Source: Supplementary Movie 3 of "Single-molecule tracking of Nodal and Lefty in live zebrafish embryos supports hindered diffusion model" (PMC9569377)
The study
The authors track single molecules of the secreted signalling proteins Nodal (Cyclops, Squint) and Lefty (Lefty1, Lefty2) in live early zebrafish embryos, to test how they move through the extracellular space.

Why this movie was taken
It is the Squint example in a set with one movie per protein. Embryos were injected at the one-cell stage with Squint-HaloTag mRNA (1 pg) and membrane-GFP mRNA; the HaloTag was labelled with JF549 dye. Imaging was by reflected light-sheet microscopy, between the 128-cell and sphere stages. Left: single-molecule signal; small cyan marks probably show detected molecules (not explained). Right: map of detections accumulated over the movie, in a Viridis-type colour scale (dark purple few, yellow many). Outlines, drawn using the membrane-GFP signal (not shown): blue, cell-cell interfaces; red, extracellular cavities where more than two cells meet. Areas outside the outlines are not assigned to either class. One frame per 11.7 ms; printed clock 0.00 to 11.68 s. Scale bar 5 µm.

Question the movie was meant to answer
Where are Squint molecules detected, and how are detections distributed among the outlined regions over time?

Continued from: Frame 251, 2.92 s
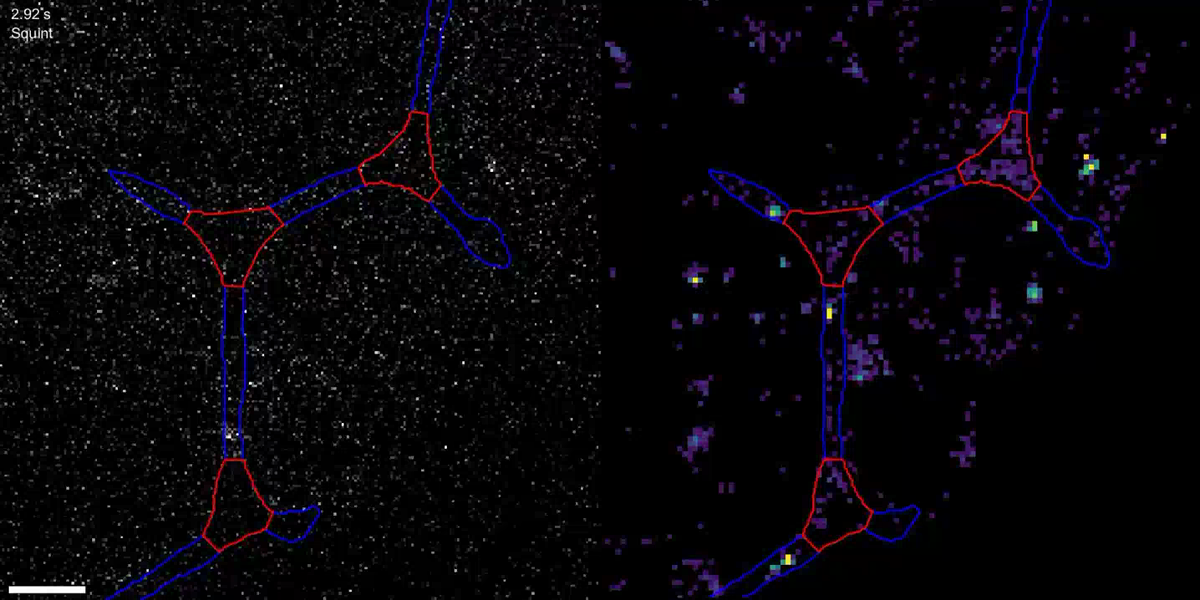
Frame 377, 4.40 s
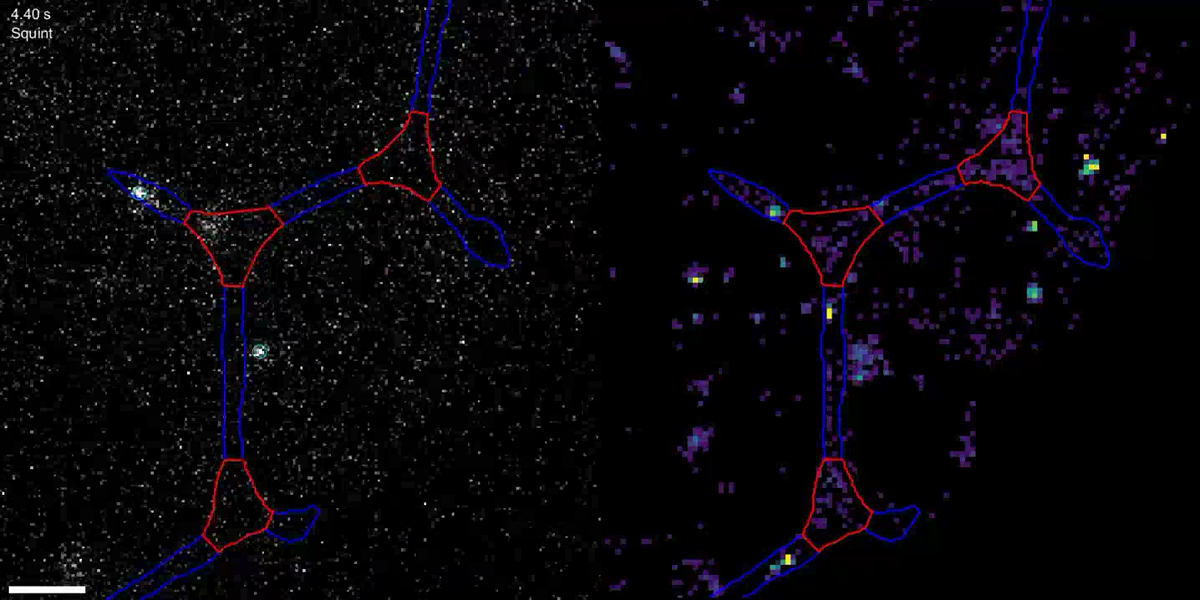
Squint on the outlined contacts and in the cavities now consists almost entirely of brief visitors, while the longest-lasting signals lie outside the outlines. At 3.42 s bright signal appears at the upper cavity's lower corner and just outside its lower edge, with haze in the left cavity; the bright signals are gone 0.23 s later. The old site below the lower cavity has bright signal nearby at 4.17 s but is empty at 4.40 s, when the upper-left contact and adjoining cavity corner light up. The map gains scattered counts in the upper-left and right-hand contacts but no new hot pixels there, so contacts also carry mobile Squint.

Right of the upper cavity, the site occupied since the first frame brightens again from about 2.9 s, wanders by a few tenths of a micrometre and then vanishes in one step at about 4.08 s. The sharp end fits a last single molecule, although several may have been there early on when the signal was brighter and broader; the slow dimming and recovery suggest it moved in and out of focus. The dim site far to the left of the long interface also persists. Holds of several seconds away from the contacts fit vesicles or unoutlined membrane.

About 1 µm right of the long interface, spots are marked at 3.18, 3.42 and 4.40 s, shifting by up to 1 µm with empty gaps between, so successive molecules are as likely as one confined, blinking molecule.

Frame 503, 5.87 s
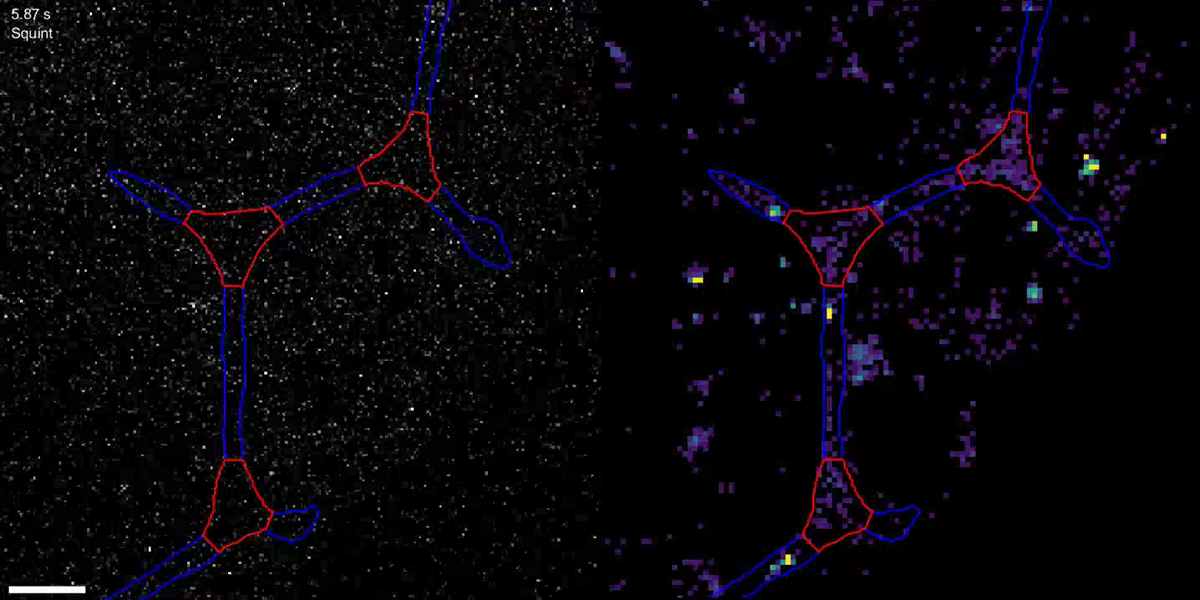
Squint continues to explore the connected fluid as brief visitors, while a faint hold begins on one outlined contact. The left cavity contains haze at every sampled time from 4.40 to 5.38 s, but at shifting places, from its upper-left corner to its right side and then its centre. It looks empty at 5.62 s and holds haze again one sampled frame later. One molecule or several could produce this, since free diffusion would cover several micrometres between samples, and the map records few of these visits.

The upper-left contact, bright at 4.40 s, is dark by 4.63 s, then holds a stretched cluster of detections at 5.62 s that is gone 23 ms later. Its return within about a micrometre, without a new hot pixel, fits repeated entry into the cleft better than continuous binding. In the contact above the upper cavity, near the edge of view, a dim spot appears at about 5.3 s and stays within a few tenths of a micrometre to the end of this interval, which suggests retention at a membrane.

Outside the outlines, the dim site about 9 µm left of the long interface has stayed lit since about 1.7 s and drops to background in one step at about 5.86 s. A single molecule held for some 4 s in a vesicle or on unoutlined membrane fits better than successive ones. A new spot appears at about 5.7 s, 2 µm left of the long interface.

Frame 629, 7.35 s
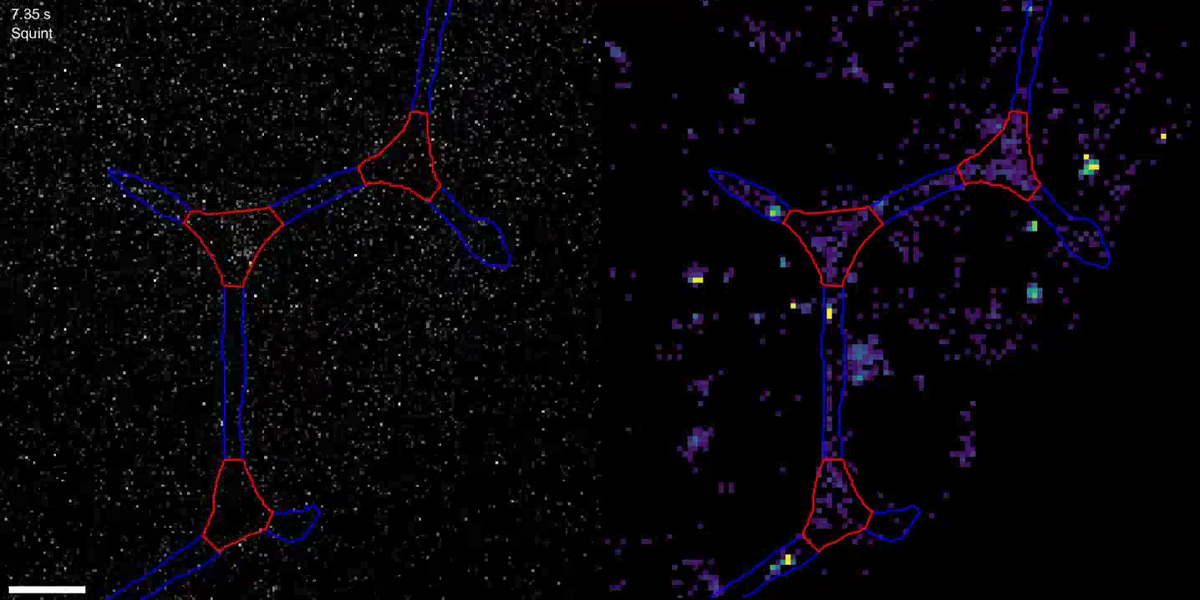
Squint shows two holds ending here, one outside the outlined contacts and a fainter one on a contact, while its fast form keeps passing through the fluid. The molecule roughly 2 µm to the left of the long interface, present since about 5.7 s, stays within about a tenth of a micrometre until 6.48 s and is gone one sampled frame later, about 0.8 s in all, turning a single compact map pixel hot. Such tight confinement fits attachment to a slow structure, perhaps a vesicle or unoutlined membrane, better than diffusion in the ER; its end could be bleaching or departure. In the contact above the upper cavity, the dim spot drifts by about 0.4 µm and disappears abruptly after 6.55 s, a hold of about 1.2 s that was marked too rarely to make a hot pixel.

In the left cavity, a bright cloud with a mark at 6.48 s lies about 2 µm away 23 ms later. If it is one molecule, that step corresponds to tens of µm²/s, close to free diffusion in fluid and far from the holds beside it. A brighter cluster outside the outlines at 6.60 s, about 9 µm from the held site, is gone by 6.86 s without adding a hot pixel, so it was probably a separate, mobile molecule. At 6.60 s a blur also lies in the long interface, then disappears, consistent with passage along the cleft. Haze recurs in the upper cavity at 6.13, 6.36 and 7.11 s, yet the map hardly changes there, which further supports undercounting of fast Squint.

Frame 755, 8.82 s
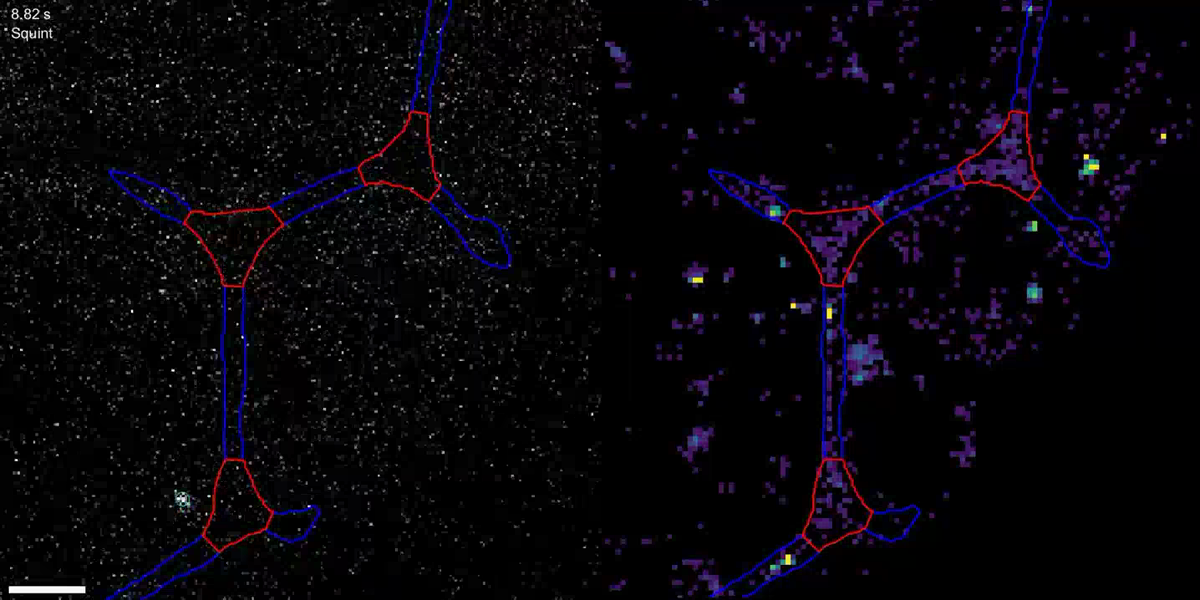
Squint keeps entering the connected fluid as brief visitors, and one molecule pauses for about 0.2 s in the long interface. Faint signal in the lower cavity at 7.58 s is followed by a spot in the upper part of the long interface, about 1.4 µm from the old held site. It is visible from 7.84 s, marked at several times up to about 8.05 s with a faint gap near 8.0 s, and stays within a few tenths of a micrometre before it is lost by 8.10 s. A freely diffusing molecule would have left within a frame or two, so this was probably a short retention at a membrane, much briefer than the early holds.

In the left cavity, haze at the corner toward the upper cavity at 8.33 s is replaced by a brighter cloud about 3 µm inward at 8.56 s, then nothing by 8.82 s. Free diffusion could carry one molecule that far, but two successive ones fit equally well. In the lower cavity, a marked spot at 8.68 s is replaced 23 ms later by one about 1 µm nearer the long interface, as expected for a molecule moving fast through the fluid.

Outside the outlines, a compact, marked cluster appears at 8.82 s about 2 µm left of the lower cavity. Fainter signal lay roughly 2 µm away at 8.10 s, but none is evident between, so identity is uncertain, and its dwell time is not yet known. The map gains a small group of counts at the brief hold and scattered ones in the lower cavity, but no hot pixel.

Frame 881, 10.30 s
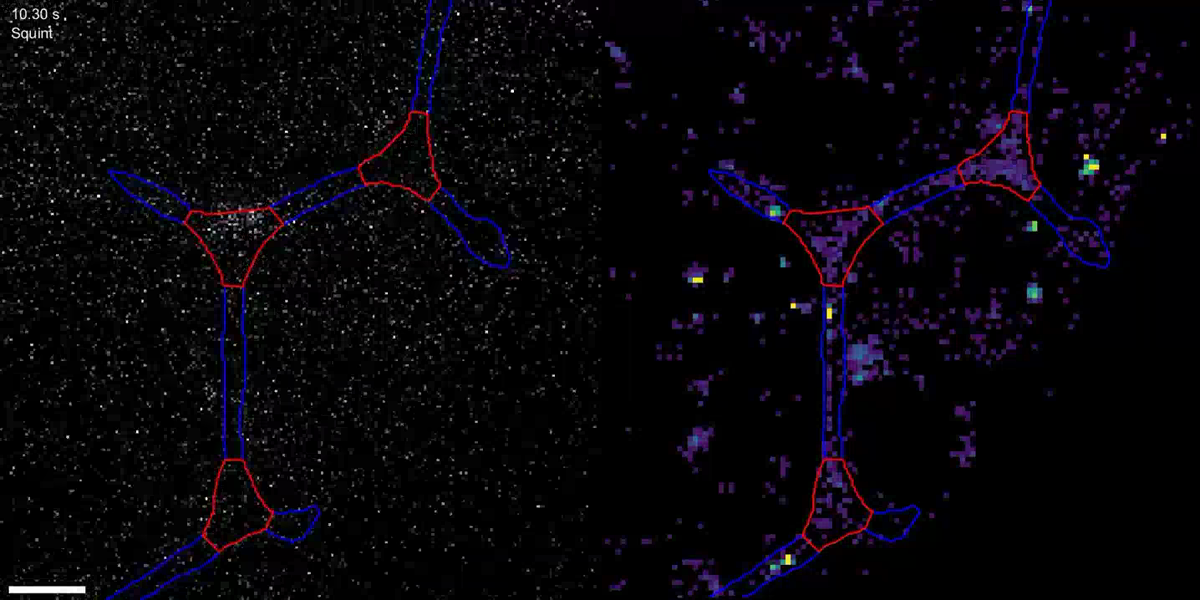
Squint keeps passing rapidly through the connected fluid, with still no sustained hold on the outlined contacts. In the upper cavity, bright signal with two marked detections spreads across the lower part at 9.08 s, marks continue at shifting positions until 9.20 s, and it is empty by 9.31 s. A bright cluster then sits at the left cavity's edge, near its tip toward the long interface, at 9.34 s and is gone 23 ms later. The lower cavity holds haze at 9.55 s, a brighter cloud at 9.66 s, then a marked spot at its corner with the short contact at 10.06 s. That spot is gone by 10.30 s, so it was at most briefly retained there.

In the left cavity, faint haze near one corner at 10.06 s is followed by an unmarked cloud about 5 µm wide along its upper side at 10.30 s. That is broad for one molecule blurred in a single exposure, so several fast molecules or out-of-focus signal may contribute.

Outside the outlines, the cluster left of the lower cavity is absent by 9.08 s, which argues against a long hold. A bright cluster about 3 µm right of the long interface at 9.55 s also disappears by 9.80 s. The map gains scattered counts, mainly in the upper cavity, and no hot pixels, so those still record earlier, slower molecules.

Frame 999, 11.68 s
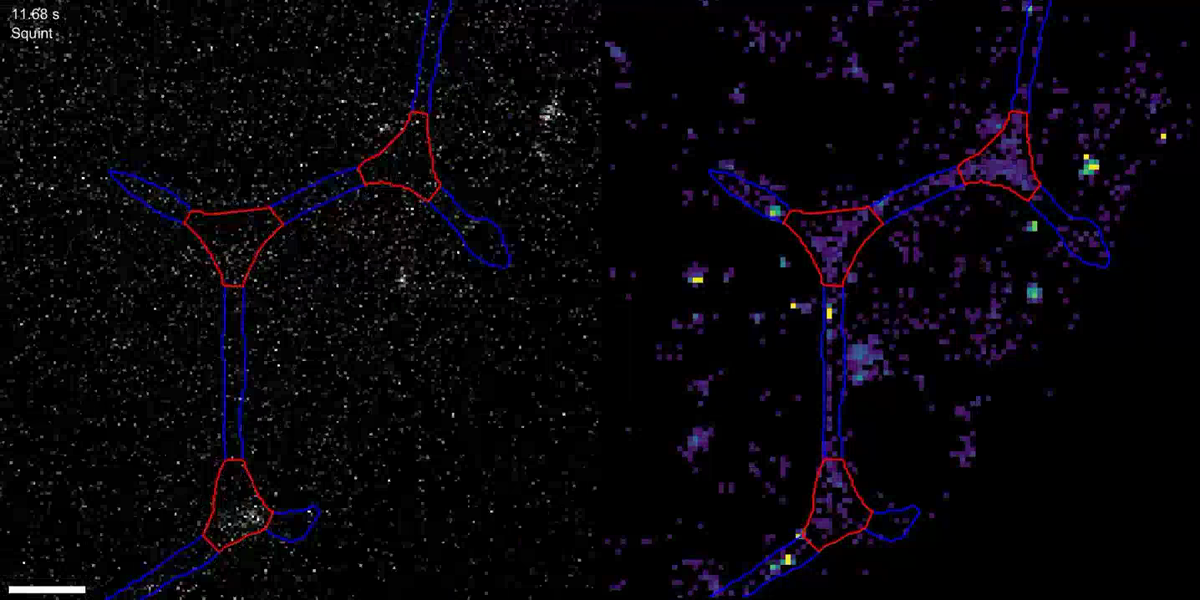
Squint is held once more at an outlined boundary, and this time long enough to brighten the map. A molecule at the lower cavity's corner with the contact below it is visible from about 10.5 s, marked almost continuously at the same place from 10.55 to 11.07 s, and gone one sampled frame later; it makes one new bright map pixel, the clearest addition at a boundary since the early holds ended at about 2.3 s. Capture at a membrane for about 0.6 s, ended by release or bleaching, fits best, though successive molecules binding there remain possible.

Free Squint still passes through: the left-cavity cloud is gone by 10.53 s, a compact marked cluster appears there only at 11.00 s, and unmarked haze fills part of the lower cavity at 11.68 s. Right of the upper cavity, signal persists from about 11.3 to 11.68 s while shifting by up to 1 µm, possibly one confined molecule.

Over the movie, Squint shows brief, patchy retention at contacts amid rapid movement through the cavities, and some of its longest holds, up to about 4 s, lie outside the outlines. Many detections remain unassigned, and the map overweights slow molecules, so it cannot give the true free fraction.

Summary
Squint, secreted by blastomeres, moves through fluid-filled clefts and cavities while cell surfaces can briefly hold it. At 0.00 s about two dozen molecules were detected, only a few at outlined contacts. Squint then separated into two behaviours. Slow molecules stayed at fixed places: below the lower cavity until 1.27 s, in the upper-left contact from about 0.42 to 1.93 s, and in the long interface until 2.26 s, by one molecule or two. Each signal ended within one sampled step, as expected for single molecules. Fast molecules crossed the cavities as blurred clouds, most visible for no more than about 0.05 s; one left-cavity cloud shifted about 2 µm in 23 ms, consistent with tens of µm²/s. By 2.92 s almost nothing was marked, probably partly through bleaching. Later contact holds were few: a faint one above the upper cavity (about 5.3–6.55 s), a pause of about 0.2 s in the long interface near 7.9 s, and one at the lower cavity's corner (about 10.5–11.07 s). The longest holds lay outside the outlines: right of the upper cavity until 4.08 s, far left of the long interface from about 1.7 to 5.86 s, and nearer it from 5.7 to 6.48 s. Release and bleaching cannot be separated as endings. This fits much mobile Squint with brief, patchy retention.

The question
Partly answered. About 60% of marks in the sampled frames fell in unassigned areas, which are far larger; per area, marks were several times denser in the outlined regions. Over the whole movie contacts held somewhat more marks per area than cavities (roughly 4 against 3 per µm²), but about 60% of contact marks came from four held sites. After those early holds ended, at about 2.3 s, cavities had the higher density, roughly 1.8 against 1.0 per µm². Contact counts were thus concentrated at a few hot pixels, whereas cavity counts were scattered, densest in the upper cavity; from 5.87 s all three cavities gained only slowly. Squint is neither confined to contacts nor excluded from cavities. The movie does not give true proportions: stationary molecules are counted repeatedly, about half of the cavity clouds carry no mark, and this is one embryo.

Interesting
First, Squint's contact holds were patchy: a few spots held signal for one to two seconds while most of each contact did not. Cell surfaces may carry local capture sites, such as receptors or proteoglycans; Oep is known to promote Nodal capture (PMC8266389), and Squint binds Acvr2b with a dissociation constant of about 65 nM (PMC4887204). Confidence is low, because few molecules were seen and nothing here reports a receptor. Two-colour imaging with tagged receptors or Oep, and dwell times in *oep* mutants or after heparinase, would test it.

Second, after the initial held molecules disappeared, cavities kept receiving visitors but long contact holds were rarely replaced. Free Squint may be resupplied from outside the illuminated plane while capture is infrequent. The study's Lefty2 movie also starts with many spots and loses most within seconds, so the decline is not special to Squint and bleaching probably contributes. Confidence is moderate for the pattern, low for the cause. Varying laser power and frame interval, and measuring recovery after bleaching, would test it.

Third, outside the outlines Squint was both held for seconds and, just right of the long interface, detected across a patch about 2 µm wide. It may sit in vesicles, roam within a compartment or lie on unoutlined membrane. Confidence is low. ER, endosome and membrane markers, or a non-permeant HaloTag ligand to label only extracellular Squint, would decide.

